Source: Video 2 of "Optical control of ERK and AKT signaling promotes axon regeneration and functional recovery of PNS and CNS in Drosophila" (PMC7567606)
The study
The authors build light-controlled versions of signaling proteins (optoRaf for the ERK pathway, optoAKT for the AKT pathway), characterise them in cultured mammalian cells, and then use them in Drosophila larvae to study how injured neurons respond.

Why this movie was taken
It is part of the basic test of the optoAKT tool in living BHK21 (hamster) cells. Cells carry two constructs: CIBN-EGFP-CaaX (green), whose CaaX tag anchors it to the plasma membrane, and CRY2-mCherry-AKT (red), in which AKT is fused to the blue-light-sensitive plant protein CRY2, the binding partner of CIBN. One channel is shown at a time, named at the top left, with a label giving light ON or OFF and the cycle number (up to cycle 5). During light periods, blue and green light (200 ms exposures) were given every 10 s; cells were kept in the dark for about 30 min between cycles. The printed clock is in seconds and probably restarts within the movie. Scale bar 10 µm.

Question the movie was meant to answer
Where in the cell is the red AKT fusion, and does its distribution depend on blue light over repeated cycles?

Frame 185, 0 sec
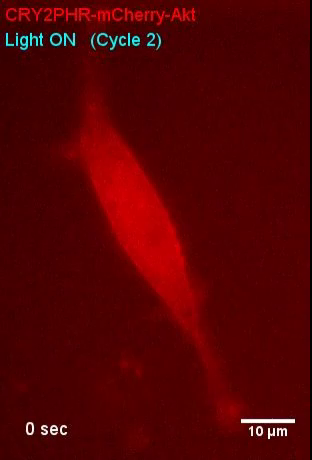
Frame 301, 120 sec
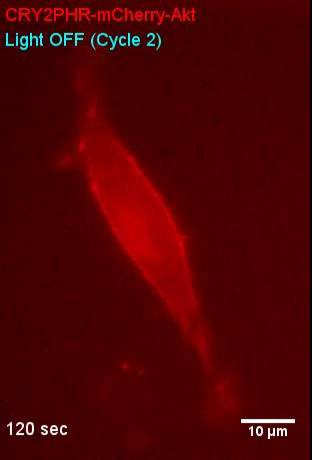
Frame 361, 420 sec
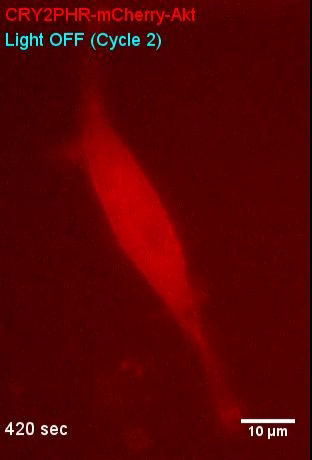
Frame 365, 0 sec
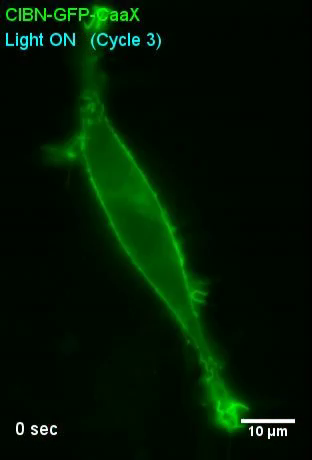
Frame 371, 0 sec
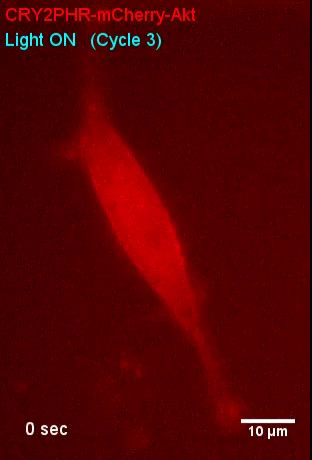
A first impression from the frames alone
The cycle 2 light-period AKT images appear to be the cycle 3 images shown again. Seen: the AKT images at 0, 30 and 80 s of light look identical under both labels in outline, protrusions, internal texture and surrounding debris. The cycle 2 120-130 s images also match the cycle 3 120 s image closely. They match the cycle 3 anchor and lead smoothly into the cycle 3 dark images, but they jump abruptly to the cycle 2 dark images. Inference: this is a movie-assembly slip, so the second capture is not shown directly. It must still have happened, because the cycle 2 dark period opens with a rim.

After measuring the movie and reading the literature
Movie shows one light period twice
In a movie meant to show five separate rounds of a light-switched protein moving to the cell edge, all 15 light-on images labelled round 2 are the round 3 images shown again, so the movie directly shows four light-on rounds rather than five.

The movie is meant to show an AKT fusion going to the plasma membrane in blue light and returning in the dark, five times in one cell. The first reader suspected that the light period labelled cycle 2 is the cycle 3 light period shown again. The pixels confirm it for all 15 stills; raw files and timestamps, which would be final proof, could not be checked.

Both light blocks hold 15 stills with the same printed clocks. In the 1-4 pixel band, 15 of 15 cycle 2 stills have their best match in the whole movie in the same-clock cycle 3 still (r = 0.92-0.95; best of 11,613 other pairs 0.89). Background without cell gives 15 of 15 as well (mean 0.68), while same-clock pairs of other light blocks average 0.03-0.11. There is no shift beyond 0.05 pixel and no change of grey scale beyond 0.6%. At the finest scale, with the cell included, the count is 13 of 15, because compression blurs noise. A control in which the same noisy pictures were encoded twice gave background 0.42-0.76; fresh noise gave 0.22-0.39. The movie falls with the first.

The images belong to cycle 3. All 15 fit the cycle 3 membrane image better than that of cycle 2, and they run smoothly into the cycle 3 dark series (0.87) but jump at the cycle 2 dark series (0.58). The cycle 2 dark series is original. Its first 6 stills fit the cycle 2 membrane image and its last 9 the cycle 3 image, consistent with a cell slowly changing shape. It opens with a rim that fades (1.01 to 0.80), so a second light period very probably took place. That is inference; so is calling this a slip, since intent is untested.

The consequence is small. Recruitment is still shown directly in 4 of 5 cycles and loss in the dark in all 5, and reversible recruitment is known for a similar tool (PMC4589684). Video 1, the only other multi-cycle movie, has no copying.

The paper does not mention the reuse. Its five-cycle plot has similar but unequal cycle 2 and 3 rises, whereas the movie gives almost identical ones. The plot may therefore rest on the true cycle 2 images, but this is undecided. Simple duplication during assembly is a known class of error (PMC4941872); nothing biological is new. The useful action is to replace the block from raw files and check what fed the plot.

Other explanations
1. Two real captures of a very stable cell: about 0.01. For: the cell moves slowly, and consecutive stills reach r = 0.89. Against: background noise matches in 15 of 15 and fresh-noise controls give only 0.22-0.39.
2. Fixed camera pattern or codec grid: <0.01. It would raise same-clock pairs of other blocks, which stay at 0.03-0.11.
3. Codec carry-over between blocks: <0.01. A full dark series and a green anchor lie between them, and with that layout fresh noise did not reach the observed value.
4. Cycle 2 is the true owner and cycle 3 the copy: about 0.03. Against: 15 of 15 stills prefer the cycle 3 anchor, and the dark-series join.
5. Cycle 2 had no light period: about 0.02. Against: its dark series opens with a rim that fades.

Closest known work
PMC4941872 (opened), nearest: defines 'simple duplication', identical panels standing for different conditions, most likely from honest error; this was the category of 230 of 782 problem papers. Same kind of problem. What differs is only that here it is a time block in a movie, in this one file.
PMC4589684 (opened): a CRY2-Akt tool that moves reversibly to the membrane, with three rounds of activation. It supports the biology independently and does not bear on the duplication.
PMC13558592 (not opened): general detection of repeated video frames.
Searches found no correction or comment on this movie; they cover PubMed Central titles and abstracts only.

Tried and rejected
Fixed-pattern noise, codec carry-over, a stable cell and reversed ownership. Other copied blocks in Video 2: none. The break between cycle 5 light and dark is a 7 px jump of the same scene (r = 0.89 after alignment), not a copy. My earlier statement that every cycle 2 still is best matched at the finest scale was too strong: 13 of 15. Two weak controls: correlation between the first and last decoded frame of one held still is high (background 0.71-1.00) but not independent, and single-image JPEG re-encoding gave 0.18-0.89 depending on quality and filter band; the H.264 control replaces them. One run printed nothing and was repeated as a check. The rim/centre ratio fails on some cycle 5 dark stills (0.81-0.86 amid about 1.05) and is used only for cycles 2 and 3.

